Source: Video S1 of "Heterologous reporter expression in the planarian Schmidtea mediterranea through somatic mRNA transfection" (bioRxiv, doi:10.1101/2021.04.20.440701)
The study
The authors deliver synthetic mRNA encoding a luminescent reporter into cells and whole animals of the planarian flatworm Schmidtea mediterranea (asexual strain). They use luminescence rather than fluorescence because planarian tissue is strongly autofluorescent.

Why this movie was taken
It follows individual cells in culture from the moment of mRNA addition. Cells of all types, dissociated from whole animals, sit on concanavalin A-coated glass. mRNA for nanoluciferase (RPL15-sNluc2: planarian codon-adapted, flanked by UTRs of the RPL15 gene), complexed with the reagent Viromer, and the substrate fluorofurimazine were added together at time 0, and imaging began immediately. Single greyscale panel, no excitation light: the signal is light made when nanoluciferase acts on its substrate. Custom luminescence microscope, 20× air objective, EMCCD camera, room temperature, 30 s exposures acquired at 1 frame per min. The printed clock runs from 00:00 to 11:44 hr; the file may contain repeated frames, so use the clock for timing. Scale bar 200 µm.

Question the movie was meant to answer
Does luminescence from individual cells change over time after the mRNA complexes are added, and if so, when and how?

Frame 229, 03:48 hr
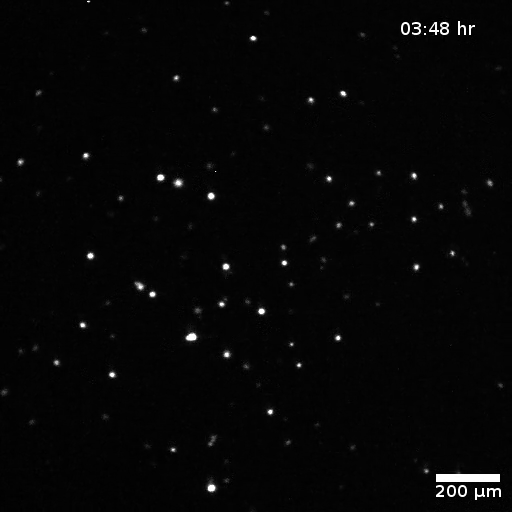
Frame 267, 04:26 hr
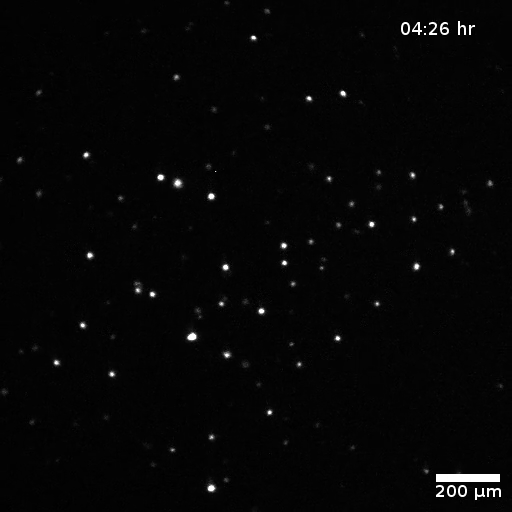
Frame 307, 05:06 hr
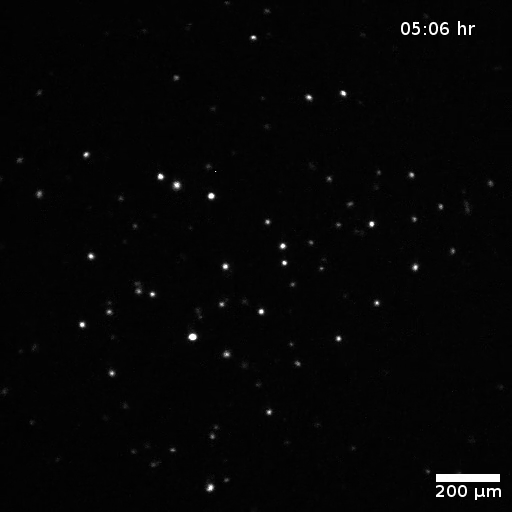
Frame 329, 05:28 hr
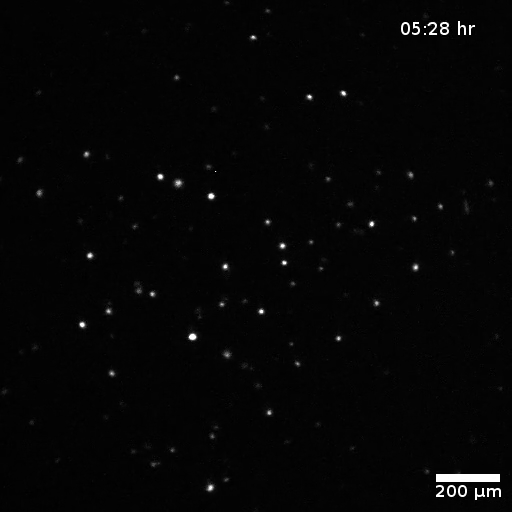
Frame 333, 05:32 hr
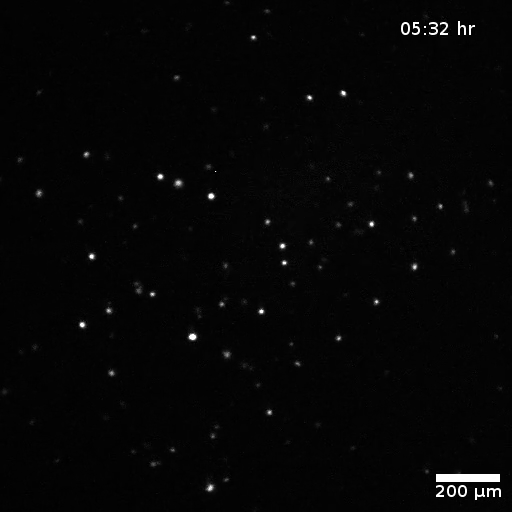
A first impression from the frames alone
Clouds of released nanoluciferase outshine the cell at their centre, tending to do so more as intact cells dim. Seen: each large haze summed to more light than the cell gave before, by about 8-fold (03:44), more than 10-fold (05:30), at least 15-fold (07:50), 8-fold (08:12), more than 20-fold (09:36) and tens of times (11:44). The rise is not monotonic and each site is a different cell. Inference: if substrate simply ran out across the dish, clouds and cells should dim together and the ratio should not grow. An increasing ratio means the block lies inside intact cells, so late darkness is not absence of enzyme and light may not track mRNA expression. This bears directly on how nanoluciferase kinetics are read. Confounds: clipping lowers the earlier cell values and raises those ratios, and an unlit neighbour may be the real source.

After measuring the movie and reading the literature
Some bursting cells spill extra-bright light enzyme
In two clear cases a glowing flatworm cell burst and the light enzyme it appears to have spilled gave about seven to fourteen times more light than the cell had given just before, but five other cells that suddenly went dark showed no such flash.

The count limits this finding. Of seven sudden losses of cell light among 141 tracked sites, two came with a cloud brighter than the lost cell and five did not. In all five a tenfold cloud up to a minute old would have been seen; after nearly two minutes it would be borderline in one and missed in another. A 5.8k cell that vanished at 08:02 left a halo no brighter than itself. Some of the five may have detached or faded rather than burst.

The clouds themselves are real, six of six. They widen and drift over following frames as a freely diffusing protein would, and the authors report such bursts, showing one in Fig 4I.

At 03:44 and 05:30 a lit cell falls by 86% and 78% in one step while the rest of the population loses about 5%, and the cloud carries about 10 and 14 times the cell's earlier light, or 7 and 9 with the harshest display correction. At 03:44 two adjacent cells overlap. At 07:50 and 09:36 the cloud starts close to a cell (chance 0.001 and 0.022), with ratios of 11-28 and 23-28, but that cell stays lit and brightens more than any comparable cell. It may be leaking, or sitting beside an unlit cell that burst. At 08:12 the proposed cell had already been dark for ten minutes, and at 11:44 neither central cell changes. I therefore do not accept a ratio that grows as cells dim: two firm and two tentative cells, with dim cells able to show only high ratios. An apparent speed-up of decay after release did not stand out against matched cells and is withdrawn.

One result needs no assignment. By 11:44 a single release gives 1.5-2.3 times the summed light of all lit cells. Substrate in the medium was still usable, and one source still held much active enzyme.

The best reading is that enzyme in some intact cells makes less light than the same enzyme outside. Whether that is poor substrate access, sequestration, inhibition or quenching is untested, and nothing here extends it to cells that never burst. The authors found most cells dark after fresh substrate and concluded substrate was not limiting; a barrier at the cell would look the same, and so would lost enzyme. Fig S12 tests the supernatant only for another luciferase. The nearest paper, PMC11409504, proposes that nanoluciferase brightens on bacterial lysis because intracellular enzyme lacks substrate. What is left as new is the comparison in two single animal cells. Permeabilising late cells, with raw counts, would decide it.

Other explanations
1. Unlit or dim neighbour is the source. For: centre cell stays lit in 471, 577, 705; none in view for 493. Against: step loss at the same frame in 225 and 331; the unusual rise in 471 and 577, though residual haze could add to it. 15% for 225 and 331, 35% for 471, 55% for 577, 80% or more for 493 and 705.
2. Rising ratio is detection bias. The smallest detectable cloud at 09:36 is about 2.5-12k, 4-20 times the dim cell. Likely contributes, 60%.
3. Display scaling or clipping. Worst-case correction lowers 10.1 and 13.7 to 6.7 and 8.8. Changes size, not sign; 3% that it makes the effect.
4. Dish-wide substrate exhaustion alone explains dimming. Late bright clouds argue against, as does Fig S9. 10%.
5. Most intact cells really lose enzyme by decay, secretion or leak (the authors' suggestions), and bursting cells are unusual. For: the five cloudless losses, Fig S9 cells that stay dark. 50%, may coexist.
6. Camera event or stray light. Excluded by spreading and drift over 2-3 frames. 1%.

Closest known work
10.1101/2021.04.20.440701 (source, opened): same bursts and spike; no cloud integration, opposite conclusion on substrate.
PMC11409504 (opened), nearest: nanoluciferase reporter phage in Pseudomonas; the strong signal is attributed to luciferase released at lysis, and intracellular luciferase is suggested not to bind enough substrate. Same idea; differs in organism, phage lysis and bulk plate reading, with no per-cell before/after ratio. What is left as new is the per-cell comparison in two animal cells, and that it happens while reporter light is fading.
PMC4161938 (opened in part): luciferin transport across the plasma membrane can limit firefly luciferase light; different enzyme and substrate, no rupture.
PMC10659404 (title and opening only): NanoLuc substrates as ABCB1/ABCG2 cargo; possible mechanism, untested here.
PMC6048188 (search result only): single mast-cell degranulation by luminescence; secretion, not rupture.

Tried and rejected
Faster decay after release in cells 331 and 471 (tau 176 to 57 and 131 to 52 min): withdrawn as evidence, since against matched cells it ranks only 5 of 34 and 6 of 35; cell 577 ranks 19 of 32.
Growing ratio as a per-cell law: not established, and biased by detection.
All bursting or vanishing cells outshine themselves: rejected, 2 of 7.
Source of 08:12 as the lower-left cell: rejected. Source of 11:44 as the central pair: the position fits one of them, no light step.
Position alone as proof for 331: rejected, chance 0.36.
Display nonlinearity: tested, reduces but does not remove the effect. The 497 fit (sigma 115 px) was not used.

